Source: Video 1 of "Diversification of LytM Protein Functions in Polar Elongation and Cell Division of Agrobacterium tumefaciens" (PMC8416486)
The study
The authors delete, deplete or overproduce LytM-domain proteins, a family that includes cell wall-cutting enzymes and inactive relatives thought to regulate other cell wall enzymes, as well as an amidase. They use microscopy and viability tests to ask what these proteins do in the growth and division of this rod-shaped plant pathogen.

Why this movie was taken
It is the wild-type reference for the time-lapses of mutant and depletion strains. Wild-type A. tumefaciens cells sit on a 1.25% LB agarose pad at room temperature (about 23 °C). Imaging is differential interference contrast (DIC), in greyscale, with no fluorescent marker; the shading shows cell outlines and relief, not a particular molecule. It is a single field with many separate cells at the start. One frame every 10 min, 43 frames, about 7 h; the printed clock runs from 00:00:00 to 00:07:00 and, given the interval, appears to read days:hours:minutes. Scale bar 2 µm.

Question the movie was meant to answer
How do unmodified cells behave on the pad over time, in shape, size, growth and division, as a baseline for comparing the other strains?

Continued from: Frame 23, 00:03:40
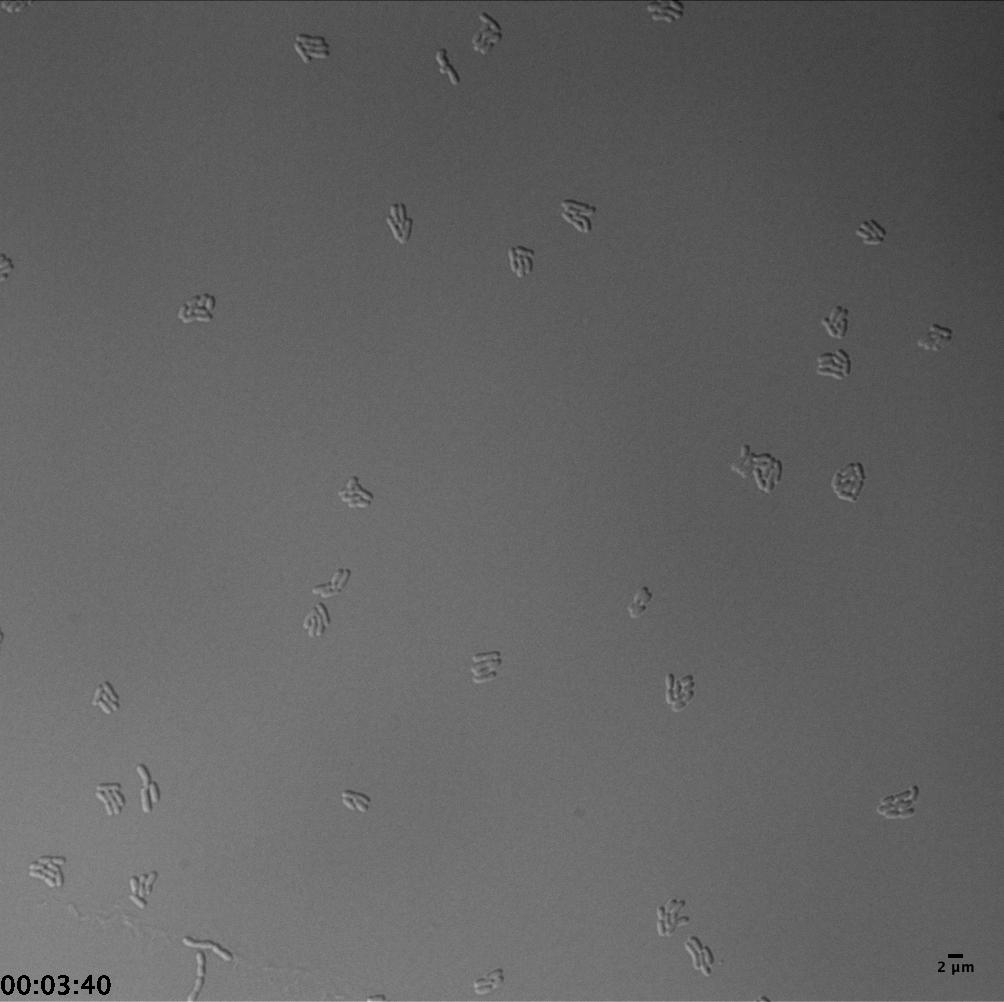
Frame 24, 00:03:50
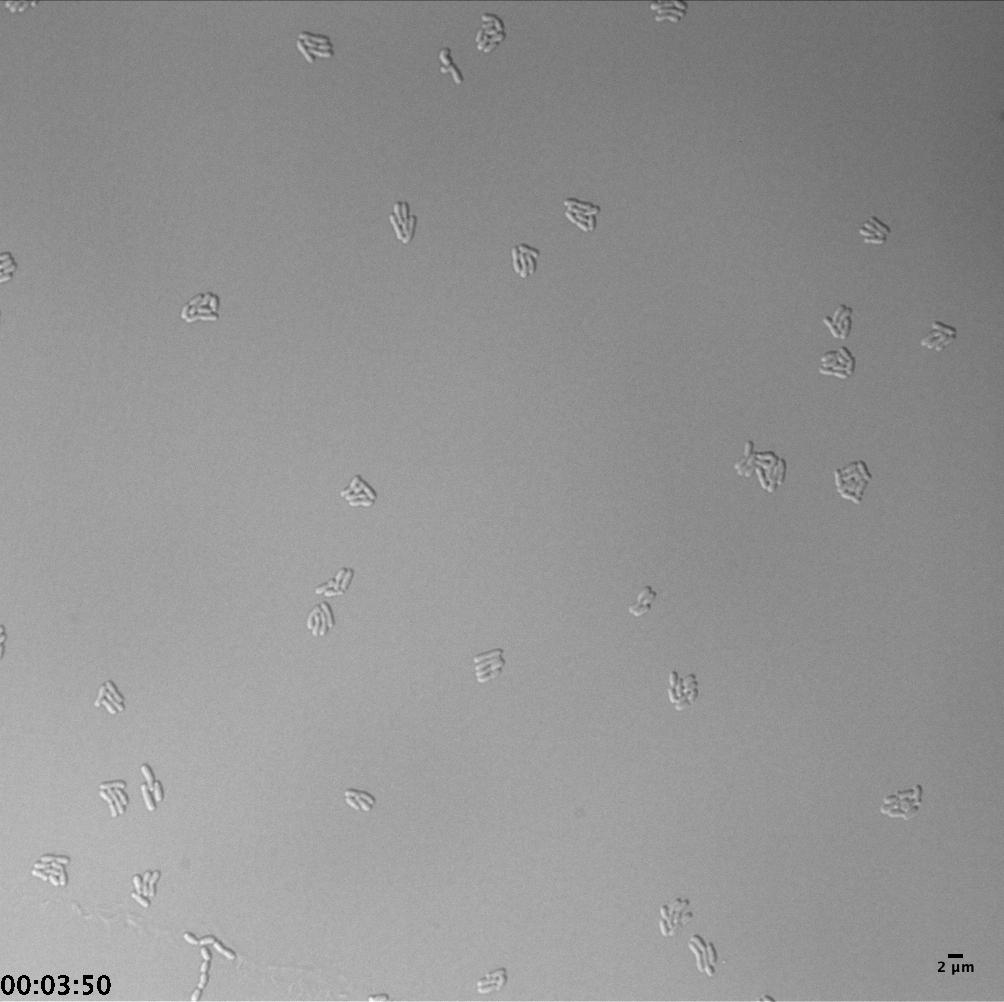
The second-round daughters are settling into compact microcolonies, mostly by pivoting at fresh septa. At a doubling time near two hours, ten minutes adds only about 0.2 µm to a 3 µm rod, too little to explain the larger rearrangements. In the group left of centre, the protruding upper cell folds in against its siblings, and the cluster at the top centre rounds up as its projecting rod tucks in. Once hydrolases have cut the septal wall, adhesion or capillary tension probably draws the loosened daughters together, while new-pole growth helps rotate them.

In the late rod near the top, both halves keep their direction, but the end that juts from the joint now points farther sideways. It lies at the septum just cut, where a new pole would be expected to grow. By the debris, the uppermost rod kinks at midcell, and the chain left behind by the resident founder shows clearer waists, so both are probably septating, though altered illumination may sharpen those waists. Neighbouring groups of parallel rods barely change, and none visibly lyses or swells.

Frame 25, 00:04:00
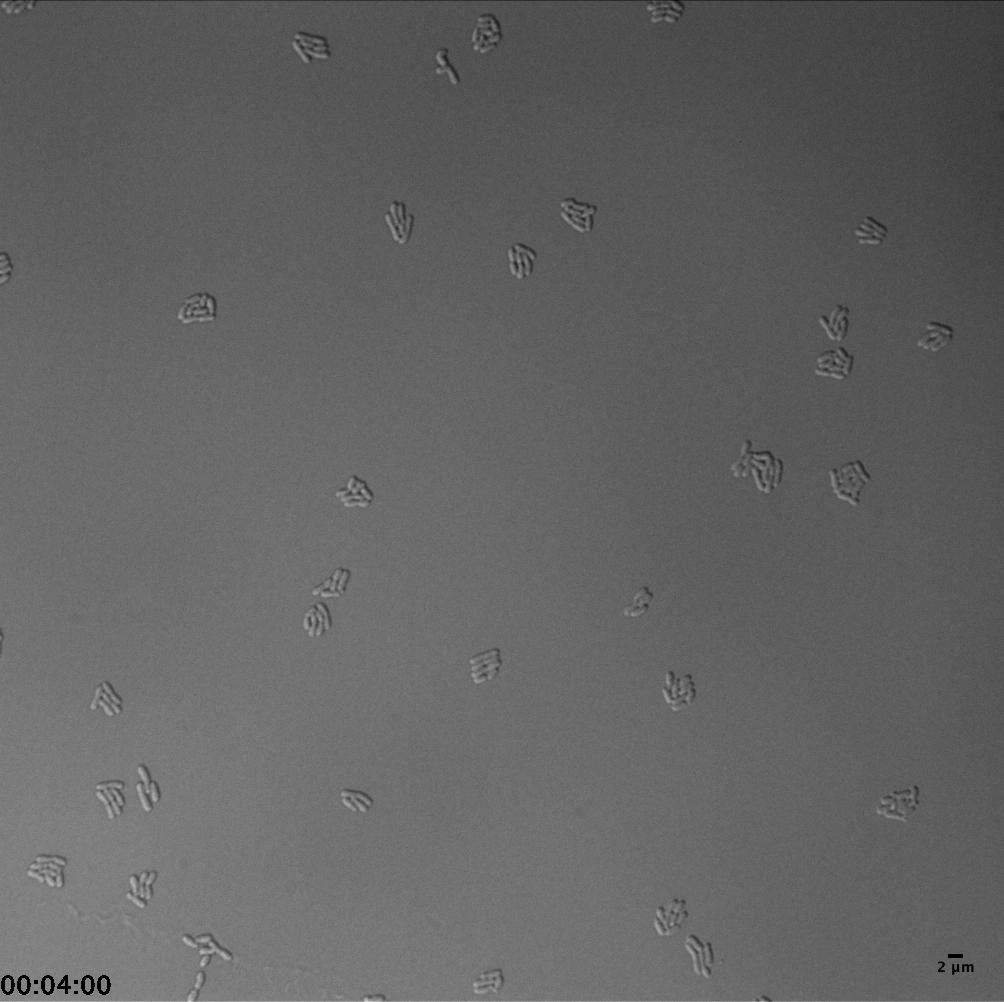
The cells beside the debris are now separating. In the resident founder's chain, which was waisted but continuous at 03:50, a gap opens at one waist and the upper segment folds in against the two daughters that had shifted away earlier. The kinked upper cell of that displaced pair now has offset, overlapping halves, so being moved did not stop it from dividing. Septal hydrolases have probably cut enough wall for these links to fail within one interval, and new-pole growth, capillary forces or fluid drift could then shift the daughters. Those waists were therefore real septation sites, not just an effect of lighting.

Elsewhere the microcolonies mainly repack. Rods in the lower-left group nestle closer, while in the group left of centre they splay again, so tightening is not one-way. In the small low-centre group, one long rod remains undivided beside two shorter cells, again showing that close relatives divide at different times. No swelling or lysis is visible.

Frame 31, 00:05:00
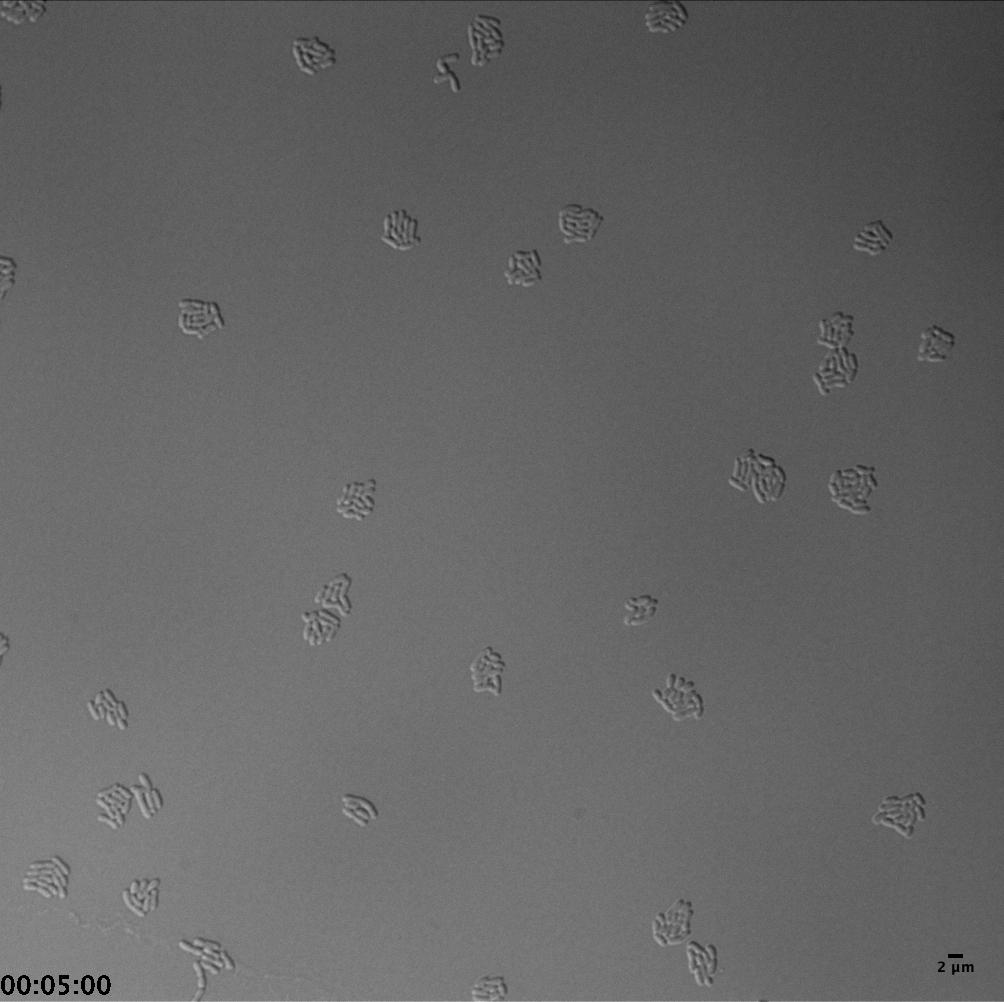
The microcolonies are entering a third division round, and it scrambles their order because each newly cut septum acts as a hinge inside a packed group. Just right of the upper centre, a stack of about four parallel rods breaks into a disordered cluster of shorter cells by about 04:30. The V-shaped group to its left becomes a fan of more rods. The ring-like colony at right splays open around 04:20-04:40, then rounds up by 05:00. Opening probably reflects growth and pivoting at cut septa, and closing reflects adhesion or capillary tension.

In the neighbouring colony, the ragged chain has become a stack of parallel rods, as new-pole growth would produce. Many colonies cover visibly more area, and several adjacent ones now touch, so neighbours are no longer strictly single lineages.

Timing still varies: the small low-centre group has mainly elongated, its outer rod still undivided. In the late lineage near the top, the end jutting from the cut septum lengthens from about 1.3 to 2.2 µm, a sign of growth close to a new pole. A second arm grows from the opposite daughter's outer end, which an unseen division there could explain. The angled arms resemble branching, and DIC cannot show whether each is a separate cell. No lysis or swelling is visible.

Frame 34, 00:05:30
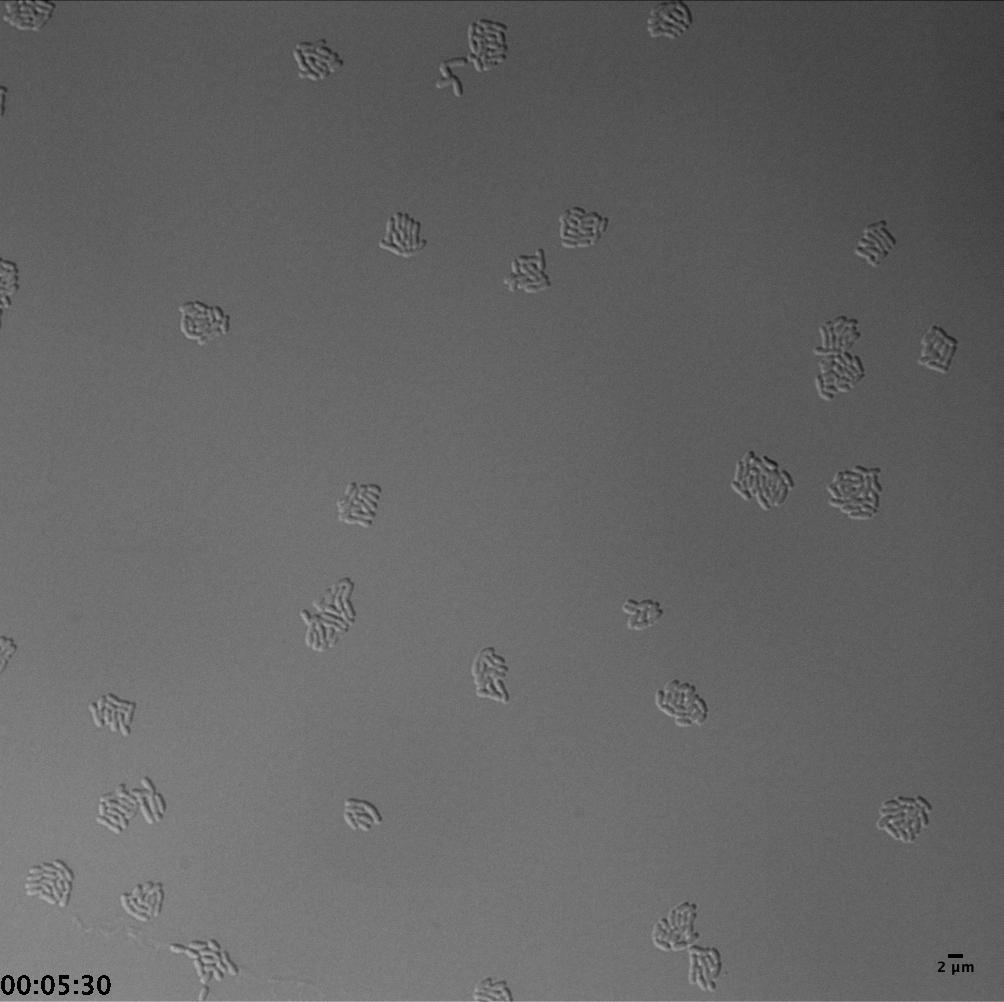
The microcolonies are still growing exponentially and, as they expand, are fusing with their neighbours. The two larger colonies right of centre have spread over about 14% and 24% more area in 30 min, which brackets the roughly 19% a two-hour doubling predicts, so crowding or nutrient depletion has not visibly slowed them. Cell outlines stay distinct throughout, so the cells probably remain in one layer, with new wall pushing the colony edge outward.

Growth and packing restore some order after the third-round divisions. The right-centre pair closes its cleft into one mass, and the two colonies left of centre join along a broader front. Ragged rods at the lower right draw into rounder clusters, probably through adhesion or capillary tension, while the ring-like colony at upper centre becomes side-by-side rods, consistent with daughters elongating past one another.

The late lineage near the top remains a few angled cells, now touching a much larger neighbour. No swelling or lysis is visible.

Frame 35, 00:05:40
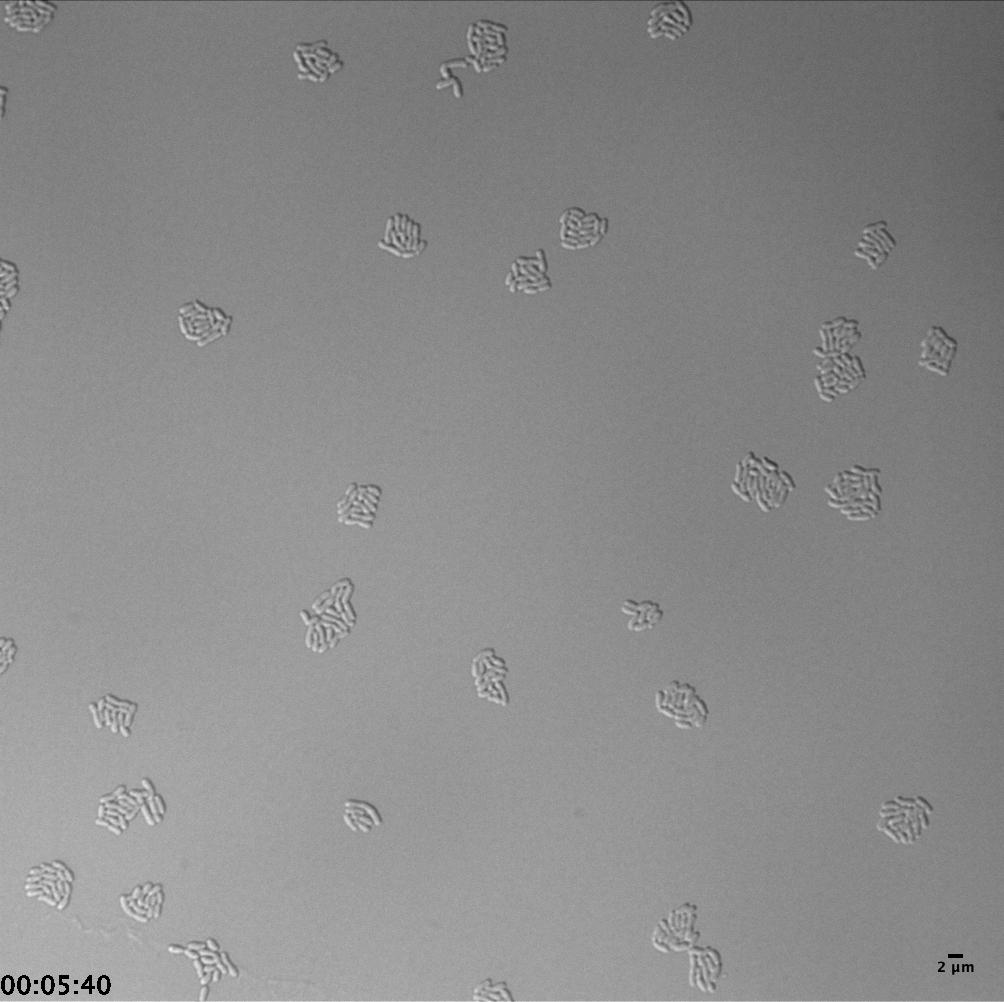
The colonies mostly keep growing in place, with a few local rearrangements as septa give way. At a two-hour doubling time, ten minutes should add about 6% to a colony's area, or only 0.2 µm to the diameter of a 7 µm colony, so the nearly unchanged outlines do not mean growth has slowed.

The clearest change is in the upper-centre colony, whose blocky stack becomes a rounded, notched cluster, while its lower neighbour draws in a projecting cell. Cells loosened at cut septa have probably pivoted and been pulled together by adhesion or capillary tension. In the small group right of the lower centre, the cells on one flank splay slightly farther apart, so local growth or pivoting can also open gaps.

By contrast, the small low-centre group keeps its long, curved outer rod with no visible separation, extending its lag behind other lineages. No lysis, branching or swelling is visible; the brighter field is an illumination change.

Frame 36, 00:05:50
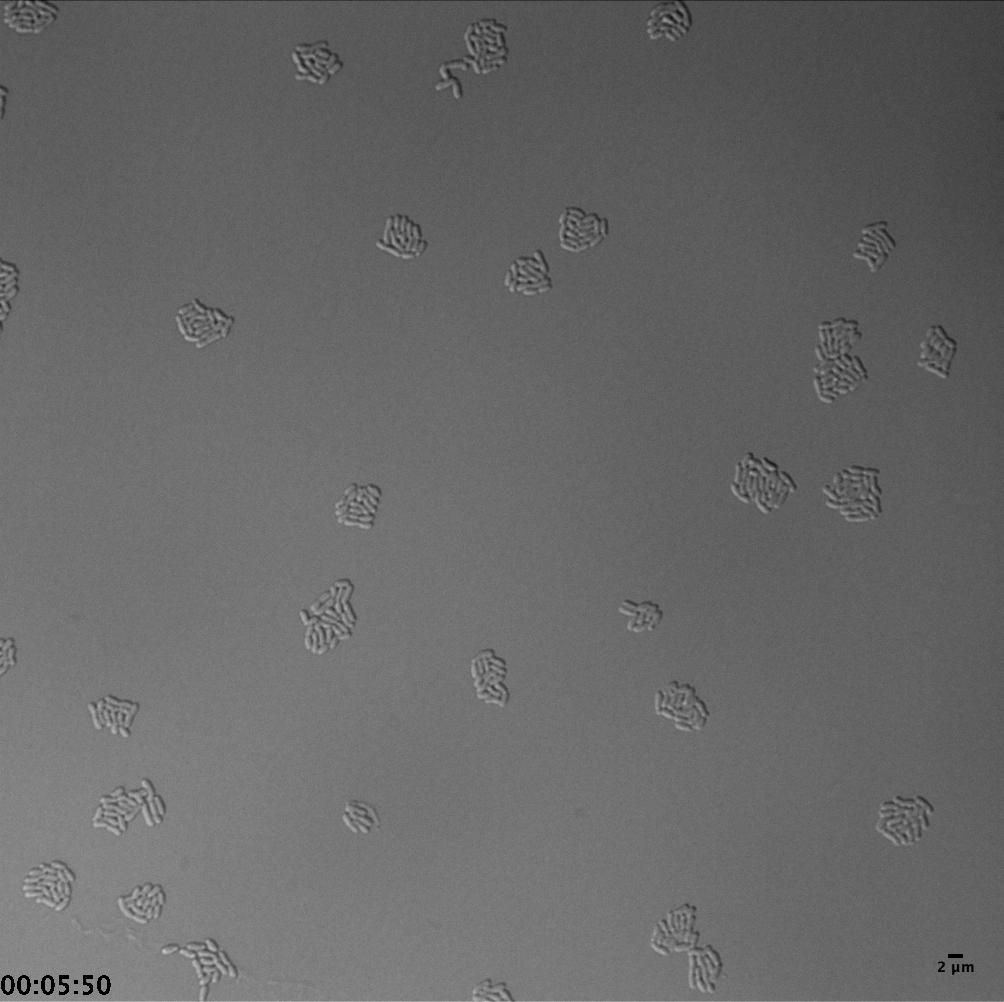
One cell of the low-centre lineage appears to have lysed. Its long, curved outer rod, about 5.5 µm along its arc at 05:40, has lost most of its relief by 05:50. Only a pale outline with a small speck remains in the same place, and the group's outlined area falls by about a tenth. An envelope that bursts under turgor and empties its cytoplasm would leave such a ghost, whereas a rod that had swum off or divided would not. This was the sister that bent without separating at 03:40, so it had gone over three hours without visible separation. Faulty septal cutting is one possible cause, but DIC cannot show the trigger. The cells beside it keep their shape.

Other colonies mainly repack. The rod projecting from the lower of the two upper-centre colonies folds further in, the tapered lower end of the colony below centre becomes blockier, and the splayed cells in the small group to its right swing closer together. These shifts exceed ten minutes' growth, so adhesion or capillary tension probably acts on cells freed at their septa. By the debris, the outermost cell instead moves slightly away and a gap opens behind it, so separated siblings are not always pulled together.

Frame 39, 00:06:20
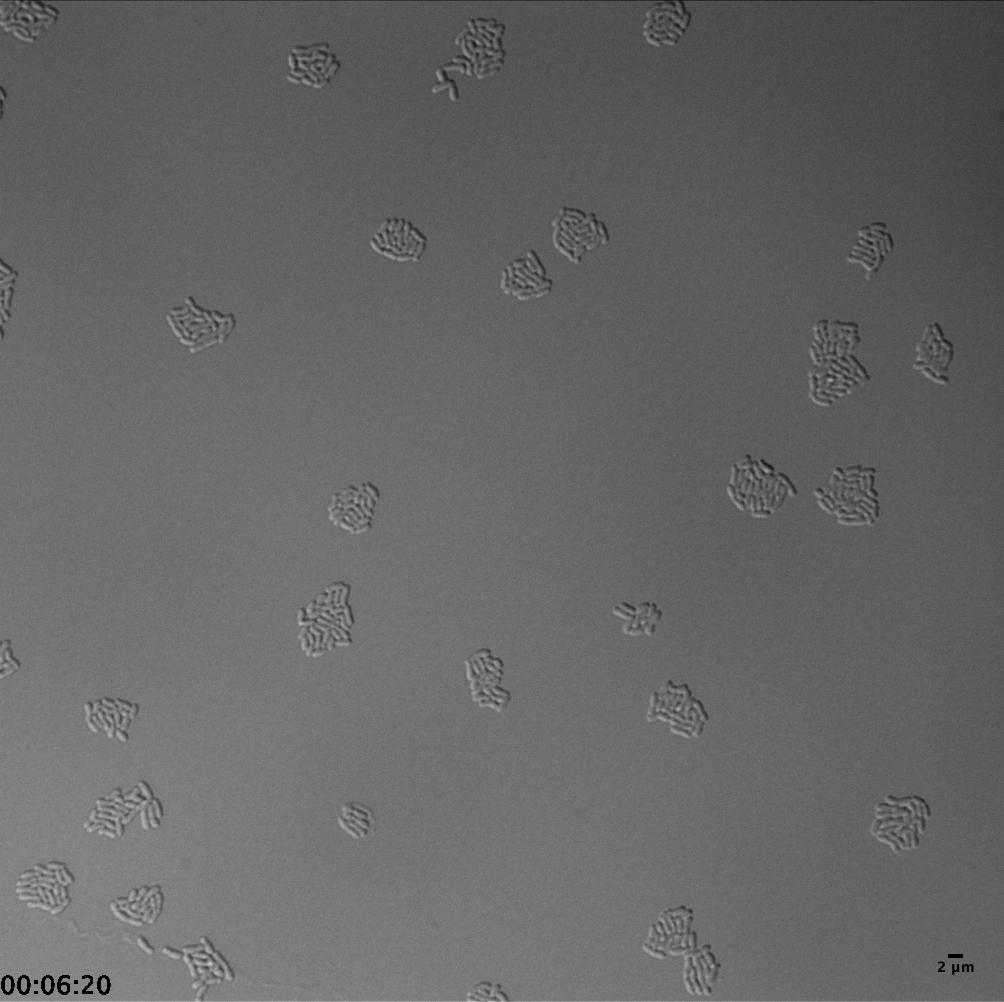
The cells keep growing and dividing, perhaps a little more slowly: colonies gain about 13% in outlined area over these 30 min, against about 17% in the half hour to 05:30. New length fills internal gaps and pushes rods out at the edges. The colony below the left-centre one closes the cleft between its groups of rods, while its upper neighbour becomes a rounder pack of shorter cells, as expected after further septal cutting. The left upper-centre colony rounds up as its projecting rod tucks in. In contrast, the far-left colony and several on the right push out end rods, so growth or pivoting at cut septa can locally outweigh adhesion or capillary pull.

Beside the debris, the outermost cell now lies clear of the group's tip, a separated daughter probably carried along the liquid film. The low-centre lineage is a stack of parallel surviving rods inside the faint outline of the lost one. Its outlined area rises only about 3%, though fading of the ghost hides some growth. The angled cells near the top barely change, so that lineage still lags. No further lysis or swelling is visible.

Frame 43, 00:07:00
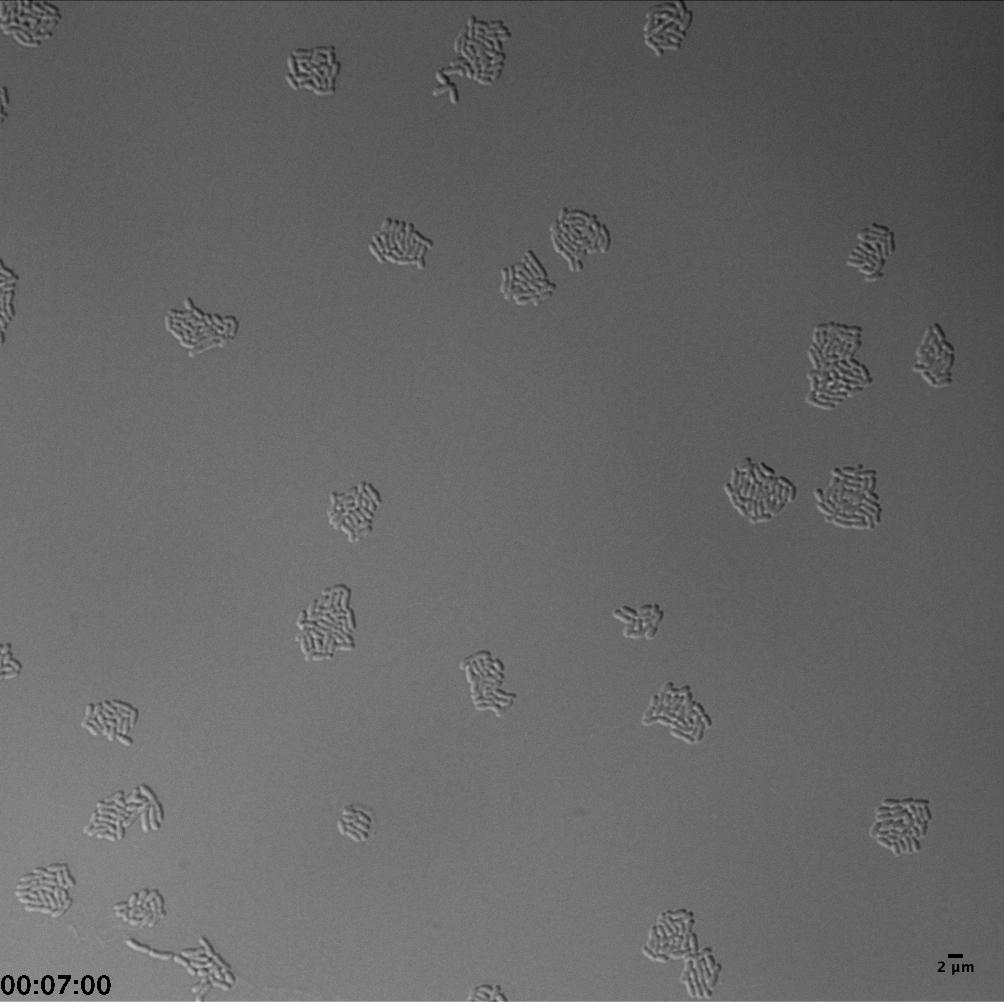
The microcolonies keep growing and dividing to the end, but they now expand more slowly. Together they gain only about 10% in outlined area over 40 min, where a two-hour doubling would give roughly 25%. Crowding or local depletion may be reducing growth, although filling of internal gaps would also hide some of it.

A second cell loss is visible. In the fan of rods just above the debris, the long curved outer rod, about 5 µm and faintly waisted, vanishes between 06:20 and 06:30. The group's area falls by about a tenth and only faint traces remain where it lay. Like the earlier ghost, it was an outermost, unusually long rod that had not visibly separated, so lysis is likely, perhaps from wall that failed at an unfinished septum; detachment is less likely but not excluded.

Division continues elsewhere, and rods in the low-centre stack break into shorter cells, as expected when septal hydrolases free siblings. Beside the debris, the stray cell and the group's outermost cell now form a nearly continuous line, through elongation, drift or both, so they need not be an undivided filament.

The wild-type baseline is therefore short rods that divide repeatedly at variable times while keeping their width, with occasional loss of a single cell.

